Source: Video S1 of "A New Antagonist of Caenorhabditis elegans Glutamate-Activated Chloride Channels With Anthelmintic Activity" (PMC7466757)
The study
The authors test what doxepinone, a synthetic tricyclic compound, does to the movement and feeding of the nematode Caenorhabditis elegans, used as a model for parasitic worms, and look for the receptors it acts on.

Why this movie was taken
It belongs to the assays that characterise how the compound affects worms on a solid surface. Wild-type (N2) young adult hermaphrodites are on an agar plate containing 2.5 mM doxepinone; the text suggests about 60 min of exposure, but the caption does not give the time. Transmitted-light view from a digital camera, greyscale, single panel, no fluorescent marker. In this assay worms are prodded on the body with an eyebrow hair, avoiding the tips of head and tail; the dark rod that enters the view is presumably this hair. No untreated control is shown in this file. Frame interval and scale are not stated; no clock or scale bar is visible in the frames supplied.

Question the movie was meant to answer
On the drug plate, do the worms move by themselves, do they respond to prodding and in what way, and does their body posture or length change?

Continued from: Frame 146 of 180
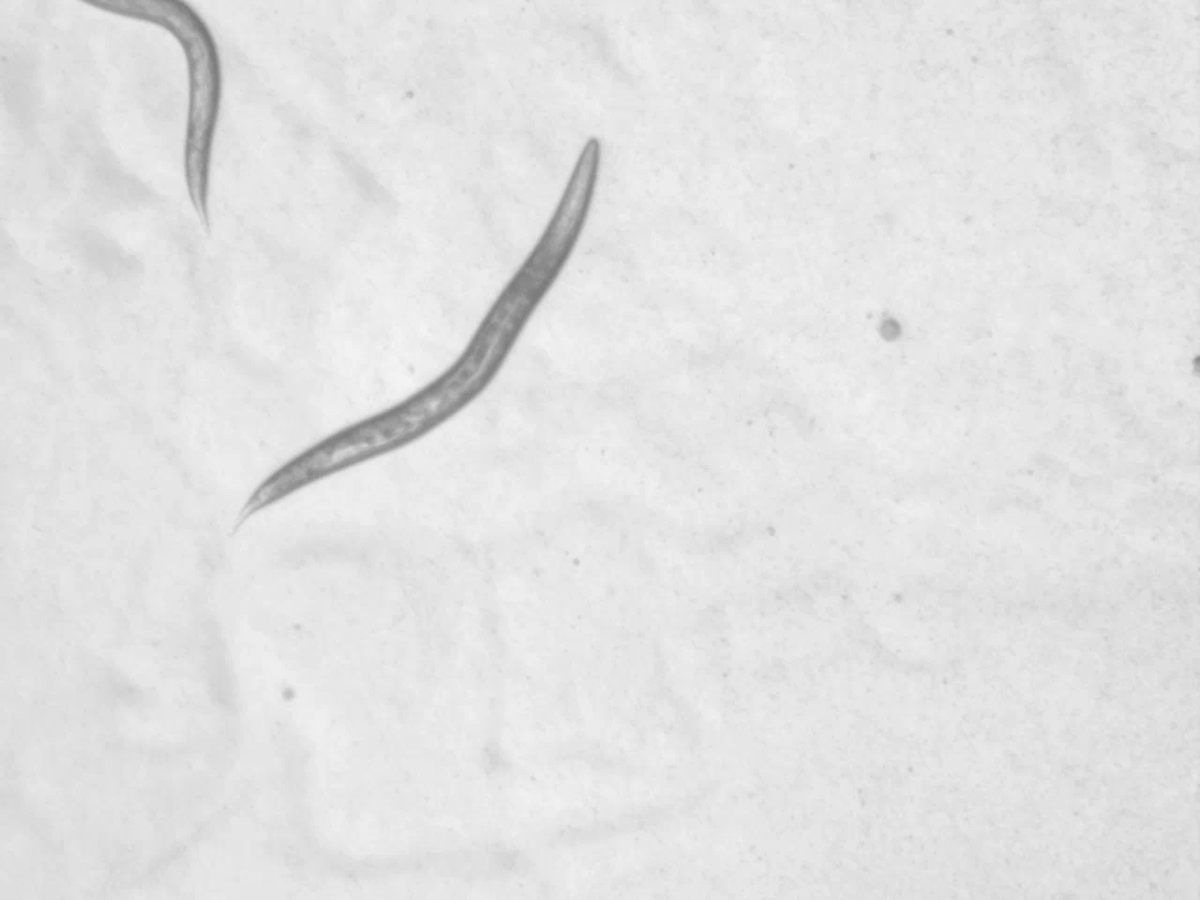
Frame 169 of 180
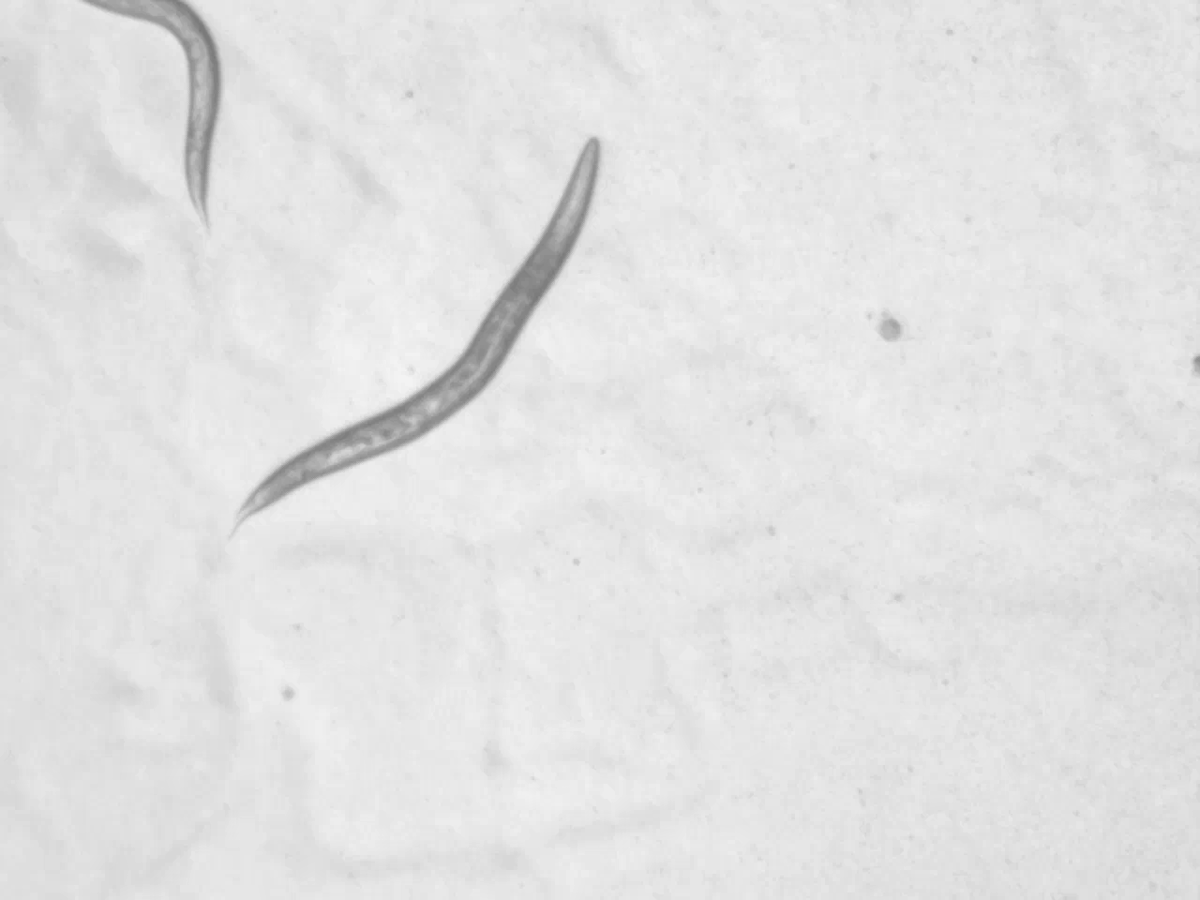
The central worm begins to re-extend, from the tail end only. The nose and both curves hold still throughout. The tail tip is steady to about frame 156, then slides back outward in steps between frames 157 and 169, by roughly one percent of body length. The rear has now regained about half of what it withdrew, and the head none. The second worm's tail does not shift, so the change belongs to this worm.

A slow give at one end, with the head still drawn in, fits muscle tone fading first in the rear half, or the cuticle and internal pressure pushing back against weakening contraction. Uneven friction between body and agar could also free the thin tail before the head. The process is slower and less complete than the approach to the shortened state, so it does not resemble a quick rubber-band relaxation, and it is not escape, which would need a travelling bend. The pale gut strip persists, so the contents have not visibly returned to their earlier arrangement. Muscle can therefore raise its tone and probably lower it again here, but still without dorsal-ventral alternation.

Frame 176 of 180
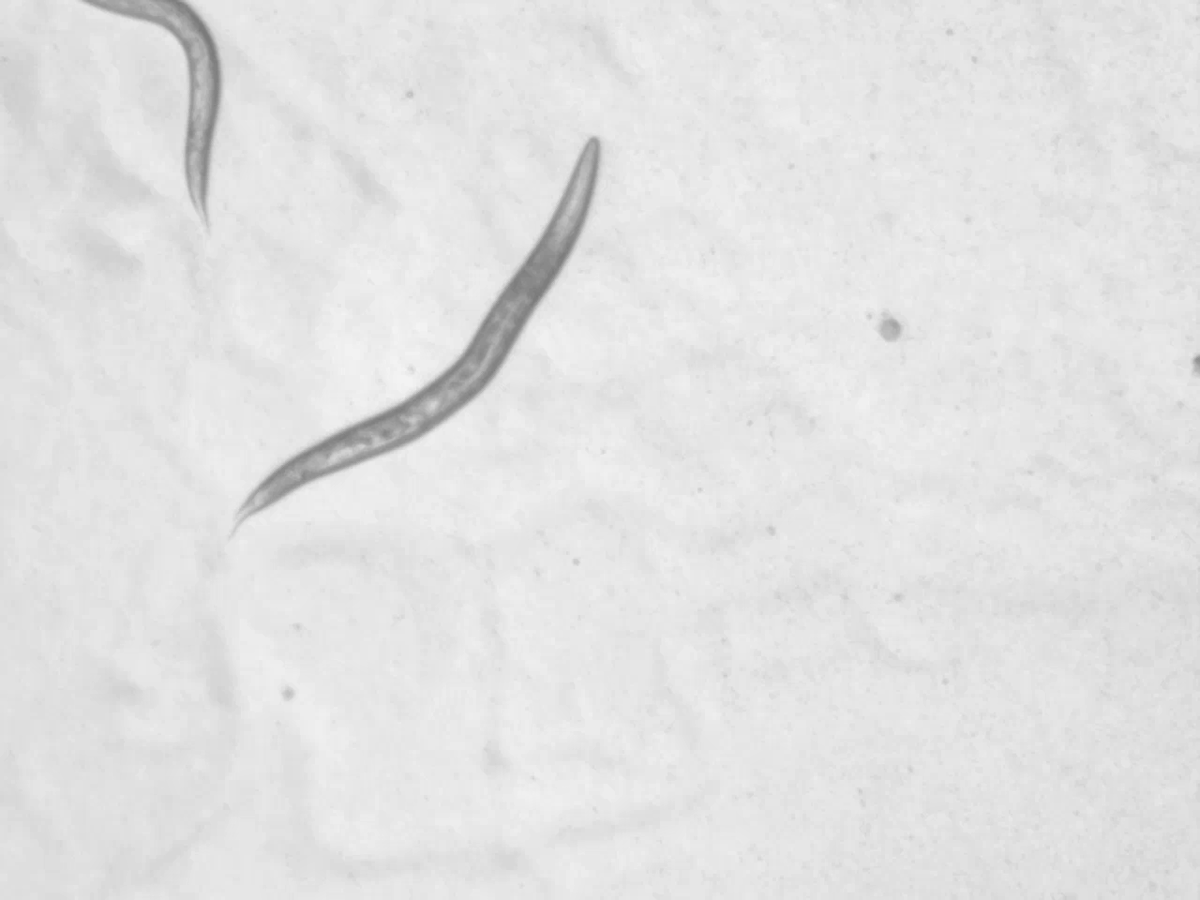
The central worm stays partly shortened, with the tail half-recovered, the head still drawn in and no bending wave. Its nose, both curves, tail tip and pale gut strip keep their places between frames 169 and 176, and the second worm stays still. The pause does not show that relaxation has ended, because slow movement appears in this recording only in occasional jumps and these few frames are nearly identical.

With the hair long gone, the worm itself is probably maintaining this posture through residual tone on both sides, although friction and the agar's water film could also hold a body whose muscle has partly relaxed. The sequence of stillness, contraction after a touch, and slow incomplete re-extension shows muscle that keeps its ability to contract, which argues against complete flaccid paralysis. It resembles the stationary state described for ivermectin, in which worms cannot crawl but contract when prodded [PMC3990606]. Excess excitation or weak inhibition of muscle remains possible, and one worm without a control cannot separate these or prove that touch triggered the shortening.

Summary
The worm crawls by alternating contraction of dorsal and ventral body-wall muscle, driven by cholinergic motor neurons and coordinated by GABA neurons. Touch receptor neurons normally trigger this motor pattern for escape. On the doxepinone plate, neither worm sent a bending wave or swung its head through frame 112. The hair lay across the central worm's mid-body without visibly moving it until frame 92. Between frames 93 and 103, as the hair swept past the head, it pulled the front of the body by about 1% of body length, and the head partly recoiled by frame 106, so contact is likely. From about frame 113, with the hair gone, both ends drew inward. The body became about 6% shorter by frame 124 and about 7% by frame 140, mostly in its middle, and thickened slightly. The tail then slid back out by frame 169, regaining about half of its withdrawal, while the head stayed drawn in to frame 176. Its muscle can therefore still contract, but no travelling dorsal–ventral alternation appeared. The second worm's visible rear never moved. Frame interval is unknown, so speeds cannot be given.

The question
Mostly answered for this one worm. Neither worm showed clear spontaneous locomotion: both kept their postures through the hair's passage, apart from the small passive pull on the central worm, and the second worm's rear stayed still to frame 176. The central worm then shortened without backing or crawling forward (compare frames 106 and 140), and partly re-extended. The likeliest reading is immobility with a contraction response to touch. The paper's ivermectin movie shows a comparable sequence: the hair plainly bends and drags a still worm, which shortens by about 9% just after the hair leaves and then partly re-extends, again without crawling. Earlier work calls such worms stationary: they cannot crawl but contract when prodded [PMC3990606]. The doxepinone contraction began about ten frames after the hair left and was seen once, so causation is likely but not proven. Without an untreated control, time scale, repeated prods or pre-drug length, the movie cannot show how strong the drug effect is, whether resting length changed, or which receptor is involved.

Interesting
First, the shortening outlasted the hair's departure and reversed only partly (frames 124–176). This could mean prolonged muscle excitation, weak inhibition, or slow re-extension of a worm whose crawling circuit is silenced. I am fairly sure of the persistence but not of the cause. Muscle calcium imaging during timed prods, in wild type and in GABA, acetylcholine or glutamate-gated chloride receptor mutants, would test it.

Second, a pale strip in the tail-half gut became clearer by about frame 135 and persisted. Contraction may raise internal pressure and displace gut contents, or a defecation step may have stalled. Rolling or refocusing is also possible, so confidence is low. Higher-magnification imaging with fluorescent food, and scoring of defecation steps, would help.

Third, both ends moved inward, but only the tail slid back out by frame 169. Tone may fade sooner in the rear, or friction may hold the head. The slide is well above the movement of the second worm, but its cause is a guess. Tracking centreline length and segment widths across many worms, with longer recordings and washout, would test this.

